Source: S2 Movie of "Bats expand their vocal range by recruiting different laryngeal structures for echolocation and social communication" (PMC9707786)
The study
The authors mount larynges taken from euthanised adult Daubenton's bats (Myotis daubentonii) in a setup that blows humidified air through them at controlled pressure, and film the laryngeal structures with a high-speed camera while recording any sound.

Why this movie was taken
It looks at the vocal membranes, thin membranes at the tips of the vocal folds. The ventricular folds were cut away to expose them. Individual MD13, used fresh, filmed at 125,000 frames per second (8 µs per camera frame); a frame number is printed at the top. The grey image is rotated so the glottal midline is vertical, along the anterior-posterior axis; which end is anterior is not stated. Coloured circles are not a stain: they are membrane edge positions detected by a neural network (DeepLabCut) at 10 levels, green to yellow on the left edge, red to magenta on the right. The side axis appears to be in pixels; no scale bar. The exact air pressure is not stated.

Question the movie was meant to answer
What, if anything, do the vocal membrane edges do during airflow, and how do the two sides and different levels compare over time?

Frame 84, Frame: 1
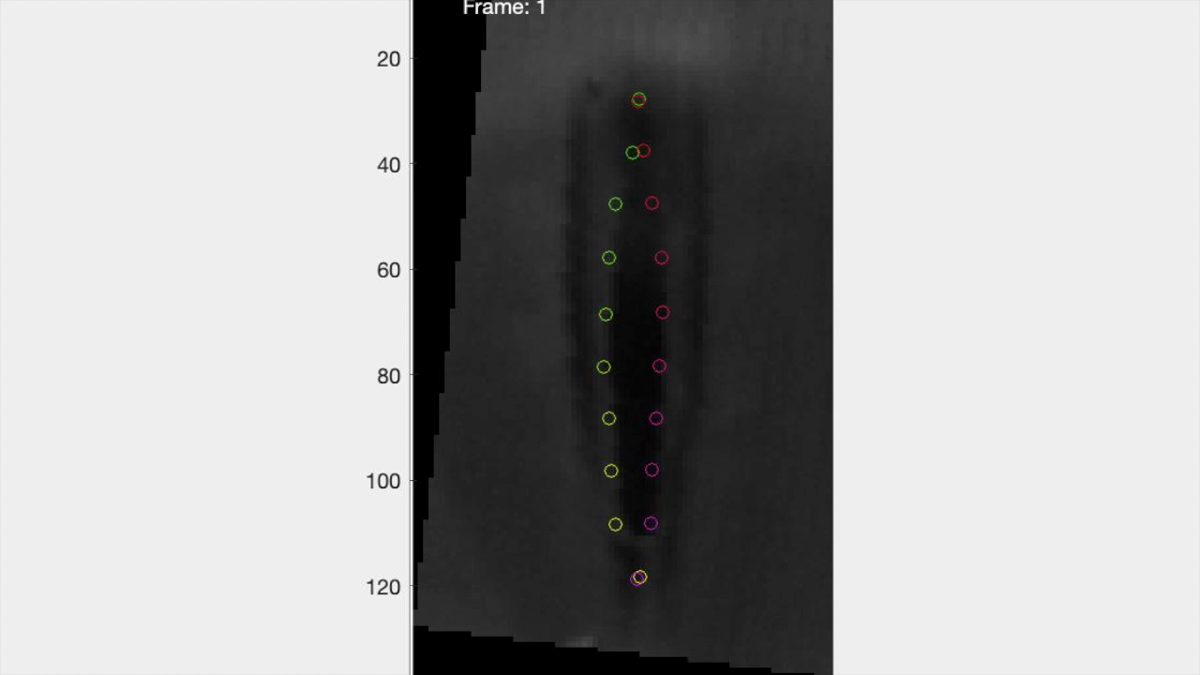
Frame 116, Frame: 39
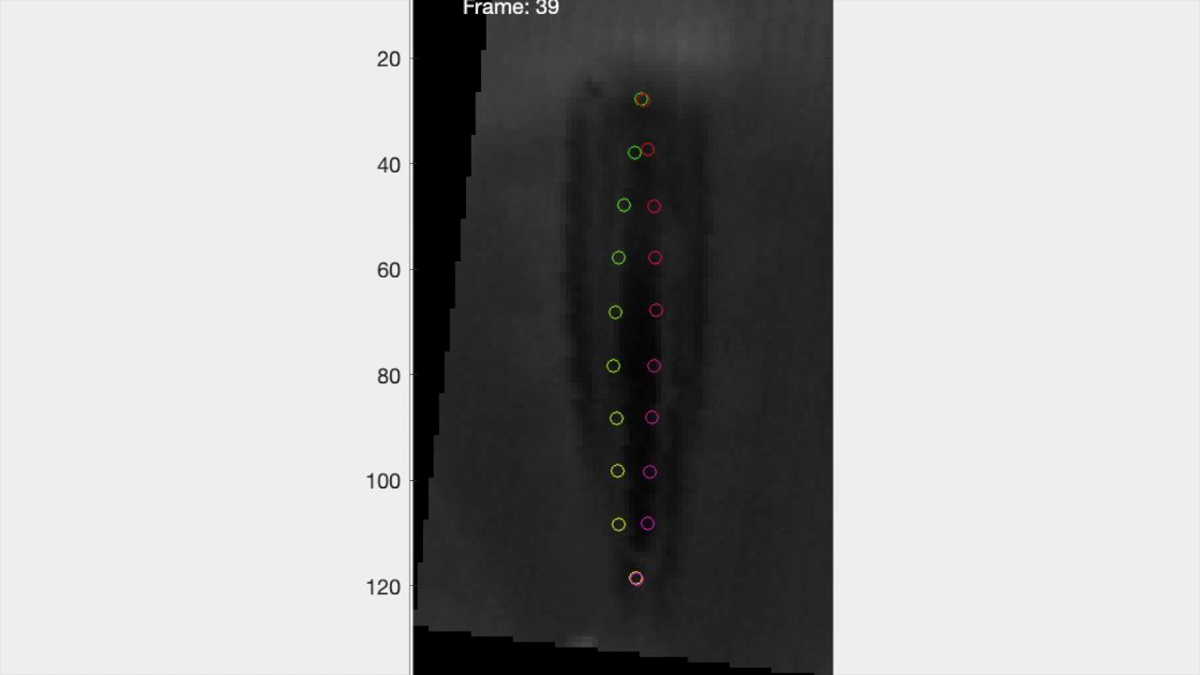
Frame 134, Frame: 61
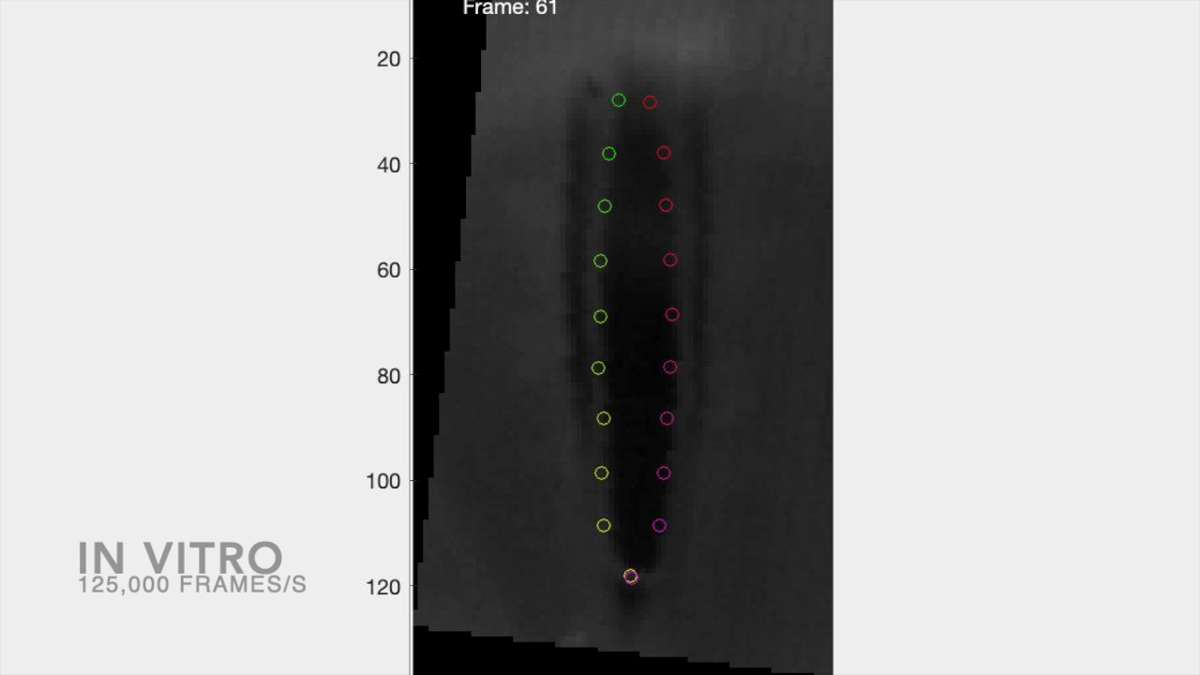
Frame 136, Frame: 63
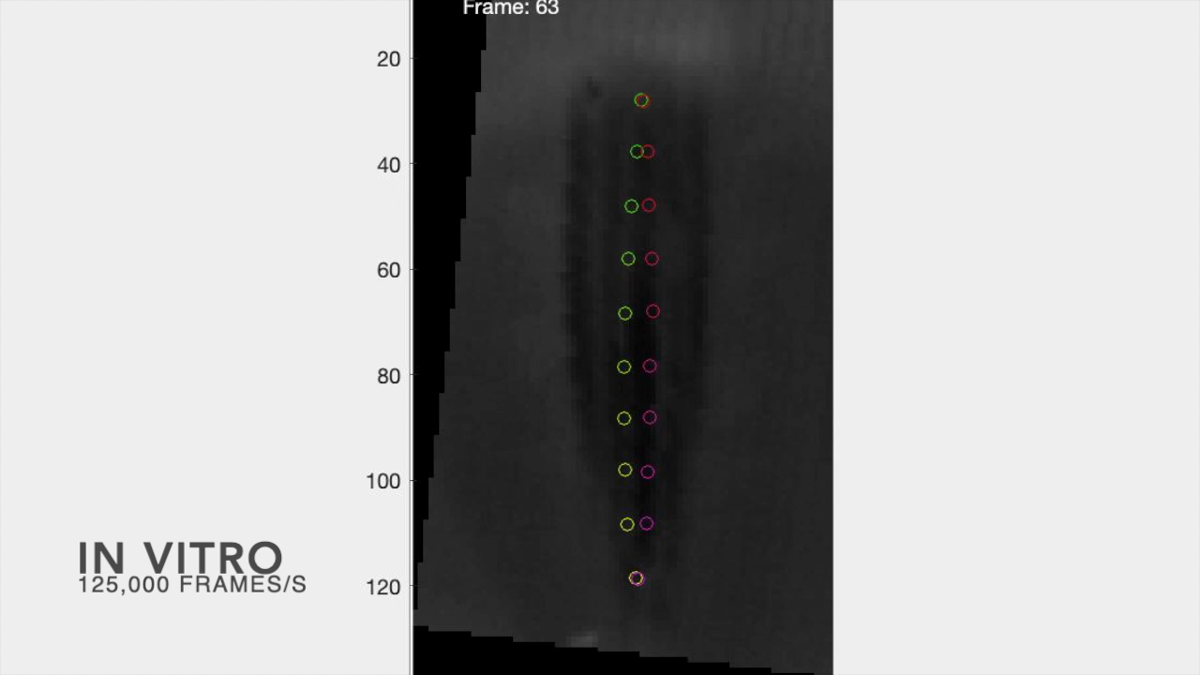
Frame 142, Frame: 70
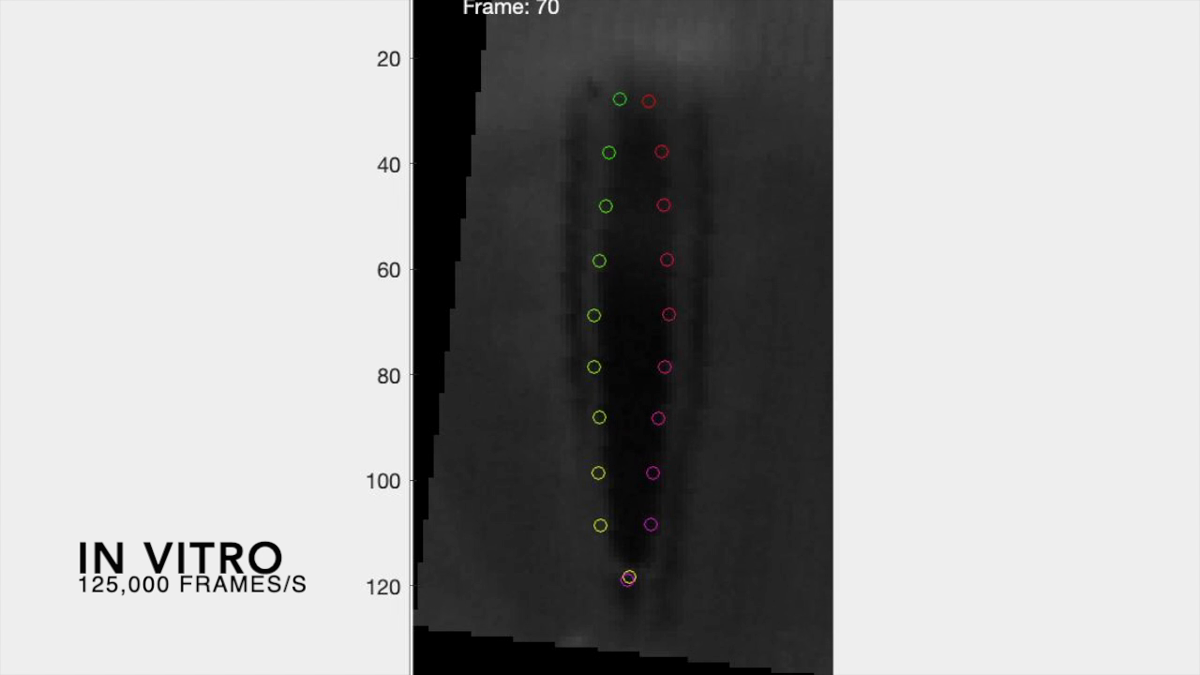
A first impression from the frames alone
Thin membrane edges alone sustain an ultrasonic oscillation near 24-25 kHz without muscle or ventricular folds. Seen: both membrane edges open and close about every five camera frames (about 40 µs) throughout, while the outer margins barely move. The dark airway changes with the tracked edges, so this is not only marker motion. Background: the larynx is excised and the ventricular folds are removed. Inference: airflow drives a light edge structure that is mechanically decoupled from the fold body. This is a direct view of a mammalian laryngeal tissue cycling above the human hearing limit. Sound is not shown.

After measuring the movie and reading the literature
Bat voice membranes flutter while the folds stay still
In one excised bat larynx with air blown through it, the thin membrane edges open and close about once every five camera frames while the thicker folds behind them stay almost still, which is the published result; whether the rate is 24-25 kHz or nearer 20 kHz cannot be settled from the movie, because its frame-rate label does not fit the paper's own plot for this animal.

What could not be tested comes first. The clip has no sound or pressure trace, and the membranes were not damped, nor the gas changed. So airflow as the driver, sound emission and the absence of acoustic resonance are not shown by this movie. It is one larynx and one clip of about 57 cycles.

What is seen is clear. The thin membrane edges open and close about every five camera frames. After onset, all 20 tracked edge points (10 levels, two sides) share this rhythm, and so does the dark airway measured between the circles in 9 of 9 rows, so it is not marker motion. At the very start only 17 of 20 tracks show it; three right-edge points moved too little. The clip catches onset: a small ripple grows with an e-folding time near 0.26 ms and levels off, while the rhythm slows by about 4%. The two sides are 37-88 degrees away from mirror timing.

The fold behind is nearly still: 0.07 and 0.44 pixel, against 15-25 pixels for the membrane edges, with a test that recovers an added 1-pixel shift. Strips right at the margin gave larger values, but the membrane sweeps across them and one failed its control. A small residual above noise may be weak coupling or the 1-5% brightness flicker.

The best explanation is self-sustained vibration of light membranes nearly uncoupled from the fold. This is the source paper's headline: 4 of 4 larynges, no fold motion, vibration matching sound (Fig 2; S1 Table). Marmoset work had shown relatively independent membrane vibration near 7-9 kHz and proposed it for bats. No new biology is left.

The '24-25 kHz' in the title is insecure. The labelled 125,000 frames per second gives about 24.4 kHz, but the paper's MD13 points lie near 19.2-20.6 kHz and its text says 10-20 kHz without stretching. At 100,000 frames per second, within the Methods range, the clip would be at 19.5 kHz, just below the usual human limit. Against a wrong label, both captions say 125,000 and the main bar of Fig 2e gives about 24.6 kHz; its inset bar gives about 36.5 kHz, so the figure contradicts itself. A different run is equally possible. The paper's broader ultrasonic claim rests on other recordings, up to 70 kHz in sound under tension.

Verdict: real, explained in kind, already published; the exact frequency needs the raw data.

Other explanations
1. Marker artefact: against, 9 of 9 circle-free rows; for, one earlier fixed-threshold row failed. 1%. 
2. Temporal aliasing of a much faster motion: against, smooth excursions at about 5 samples per cycle, and vibration matches sound digitised at 250 kHz in other analysis. Not directly excluded for this clip. 2%. 
3. Playback counting: file frames taken as camera frames give a false 29.3 kHz; the printed clock corrects it. Does not explain the motion. 
4. Wrong frame-rate label: for, 24.4 x 0.8 = 19.5 kHz fits MD13 in Fig 2f, while S1 at its label fits MD13 ventricular folds (about 2.1 kHz). Against, legend and caption both say 125,000 fps, and the main scale bar of Fig 2e gives about 24.6 kHz. The inset bar gives about 36.5 kHz, so that figure is inconsistent. 40%. 
5. Acoustic resonance driving passive membranes: the ventricle is removed, so a ventricular cavity whistle is unlikely; tube coupling is untested. 5%. 
6. Whole-fold vibration: against, fold body under 3% of membrane motion; a residual above noise remains (0.07 and 0.44 px), which may be optical flicker or weak coupling. 3%.

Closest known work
Nearest: PMC9707786 (opened), the source: same larynx, same movie, same claim; nothing of the biology is left as new. 
PMC6785551 (opened at passages): excised marmoset larynx, vocal membranes vibrating relatively independently for calls near 7-9 kHz; proposes the same for bats; lower frequency, fold coupling not excluded. 
PMC12188125 (opened at passages): macaque membranes removed, effect on phonation threshold; cites the bat paper for membranes-only vibration at 10-20 kHz. 
PMC11966155 (opened at passages): New World monkey frequency jumps with a membrane mode. 
PMC5717665, PMC8742360 (search openings only): rodent ultrasound made by an aerodynamic whistle, a different mechanism.

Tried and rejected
Threshold tracking of the outer margins gave 1-11 px apparent motion, and texture strips touching the margins gave 1.23 and 0.80 px; the membrane sweeps over this groove and the left strip's injected-shift control failed (read 0.23), so both were dropped for fold-body registration. Fixed-threshold dark width failed at one upper row and was replaced by normalised and adaptive measures that worked in 9 of 9 rows. Counting file frames as camera frames gave a false 29.3 kHz. By eye, Fig 2e has about 4 sampled columns per cycle against 5.1 camera frames in the clip, so panel and clip are not sampled alike; this did not settle the frame rate. First decode ran out of memory.

